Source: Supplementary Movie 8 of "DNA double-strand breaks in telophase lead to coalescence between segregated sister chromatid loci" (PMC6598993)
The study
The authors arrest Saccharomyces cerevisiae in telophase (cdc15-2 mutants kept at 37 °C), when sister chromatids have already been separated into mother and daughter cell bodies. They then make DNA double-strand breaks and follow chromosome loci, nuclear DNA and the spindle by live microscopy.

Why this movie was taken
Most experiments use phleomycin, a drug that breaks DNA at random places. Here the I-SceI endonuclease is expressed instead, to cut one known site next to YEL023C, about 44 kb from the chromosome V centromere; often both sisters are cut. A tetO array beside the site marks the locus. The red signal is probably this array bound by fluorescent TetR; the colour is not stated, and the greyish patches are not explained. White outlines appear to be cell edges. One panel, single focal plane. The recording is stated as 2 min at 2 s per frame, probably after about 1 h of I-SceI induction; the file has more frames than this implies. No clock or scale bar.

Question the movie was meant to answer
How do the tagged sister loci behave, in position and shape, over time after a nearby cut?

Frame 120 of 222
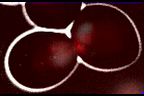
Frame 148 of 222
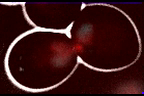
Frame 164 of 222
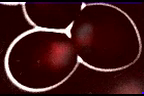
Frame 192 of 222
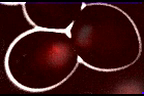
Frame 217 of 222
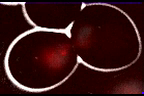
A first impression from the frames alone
Neck locus stretches into a strand, then disappears within one exposure as the partner's lobe gains a large TetR mass. Seen: the compact TetR focus dims (148-151) and draws out through the neck into a thin strand joined to the partner's diffuse signal (157, 163). In frame 164 the strand is gone, the neck is dark, and the partner's lobe holds a much brighter, broad TetR mass. Inference: slow stretching followed by a jump within about 2 s fits chromatin or a nuclear bridge under tension losing one anchor and recoiling. Steady motor transport should instead give intermediate positions. A cut 44 kb from the centromere could free an arm in this way. The partner gains more signal than the neck loses, so the lobe must also have turned or come into focus.

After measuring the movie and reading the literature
Stretched chromosome spot crosses yeast neck abruptly
In one yeast cell a marked chromosome site near an induced DNA cut thins into a line in the neck between the two cell bodies, then within one 2-second exposure the neck empties and the nucleus on the other side brightens and swells; the paper already shows the line and the crossing, and whether the sudden step is elastic recoil or a nucleus turning into focus cannot be told from this film.

In this telophase-arrested cell a chromosome V locus beside an I-SceI site sits at the neck for over a minute while its sister lies in the left-hand cell body. From about 66 s the spot dims, slides towards the sister and thins into a line: its peak falls from 187 to 106 and its centroid moves 8 pixels in 16 s. Between the 82 s and 84 s exposures the line vanishes and the left nucleus becomes brighter and larger. The 222 file frames hold only 57 exposures, so this is one 2 s step.

The change is real and local. The lobe rises about six standard deviations and the neck falls about four, while an unrelated nucleus, the vacuole-like area and the outlines do not change. The swollen lobe shifts about 6 pixels away from the neck and partly returns within 8 s.

The first reader noted that the partner gains more than the neck loses. This holds: after removing the earlier trend the lobe gains 8.1-10.4k units and a wide neck window loses 4.2-4.5k. The other nucleus's loss is small against its normal variation. I had thought the total was conserved, but ordinary windows vary as much, so that test decides nothing. Some turning or focusing of the lobe is therefore likely. The label, TetR-RFP, also fills the nucleoplasm, so the mass is not a measure of chromatin.

The best reading is the authors' own: the stretched locus finished crossing into its sister's cell body, here faster than the sampling, as the partner nucleus changed shape. Tension, loss of an anchor and recoil are untested. There is one focal plane, no spindle or envelope marker and no uncut film, and the spot is clear in the lobe only from 94 s. The argument that motors would give intermediate positions is weak, because such positions precede the jump.

A stretched signal in the neck is seen in all three I-SceI movies, but the sudden step in 1 of 3. Movie 9 crosses over several exposures with two foci and movie 10 shortens slowly.

The paper reports the core: the legend describes waiting at the neck, the line and the crossing, the text calls the stretching striking, and Supplementary Fig. 8c shows what appears to be this cell as a line at 60 s and an empty neck at 64 s. Stretching and recoil of marked arms are known from normal anaphase (PMC2938479). What is left is the speed of one step in one cell.

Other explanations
(1) Release and recoil of a strand under tension (about 20%). For: gradual thinning then a one-step jump; the lobe moves about 6 px away from the neck and partly returns. Against: 0 of 2 other I-SceI movies show it; tension and anchors are not visible; the lobe gain exceeds the neck loss, which recoil alone does not explain.
(2) Focus or rotation only, with the locus leaving the plane and not crossing (about 15%). For: excess gain, shape change, small rise of the grey channel (+1.55, SD 0.86), no clear focus for 10 s after the jump. Against: the strand was already sliding towards the partner; the neck stays dark to the end and a focus appears in the partner lobe later.
(3) Ordinary fast movement of the locus, without a mechanical event: part of the best reading. Movie 9 shows a crossing over several exposures with two foci.
(4) Splice, encoding, stage or lamp artefact (<2%): the change is local, outlines are stable, and the paper's still panels agree.

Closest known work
PMC6598993 (source, opened): same event; line and crossing reported and pictured; suddenness and lobe swelling not discussed. PMC2938479 (Renshaw 2010, passages opened): stretching then condensin-dependent recoil of tetO-marked arms in normal yeast anaphase; same kind of behaviour, but undamaged and during separation, not return. PMC12604858 and PMC11253511 (passages opened): later late-mitosis DSB papers; the returned passages mention regression and a long thin nuclear bridge, no snap. PMC12528419 (abstract only): nuclei joined by chromatin bridges in human cells are under tension. Left as new: only the one-exposure step and lobe swelling in 1 cell.

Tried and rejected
Signal conservation as proof of transfer: my first sums looked balanced, but detrended sums and the null windows do not support that, so I withdrew it. Global brightness: raw means suggested the unrelated nucleus also brightened; gone after background subtraction. Size of the largest step as a specific mark of a snap: 7-8% here, but also 7.1% in movie 3 and 15.8% in movie 5. On inspection the movie 3 step is discrete foci moving, and in movie 5 both nuclei and a neighbour brighten together, total +11%; neither is an emptied neck, but the number alone is not specific. Movie 9's step is a small local shift of the spot. Grey patches: identity not stated, used only weakly.

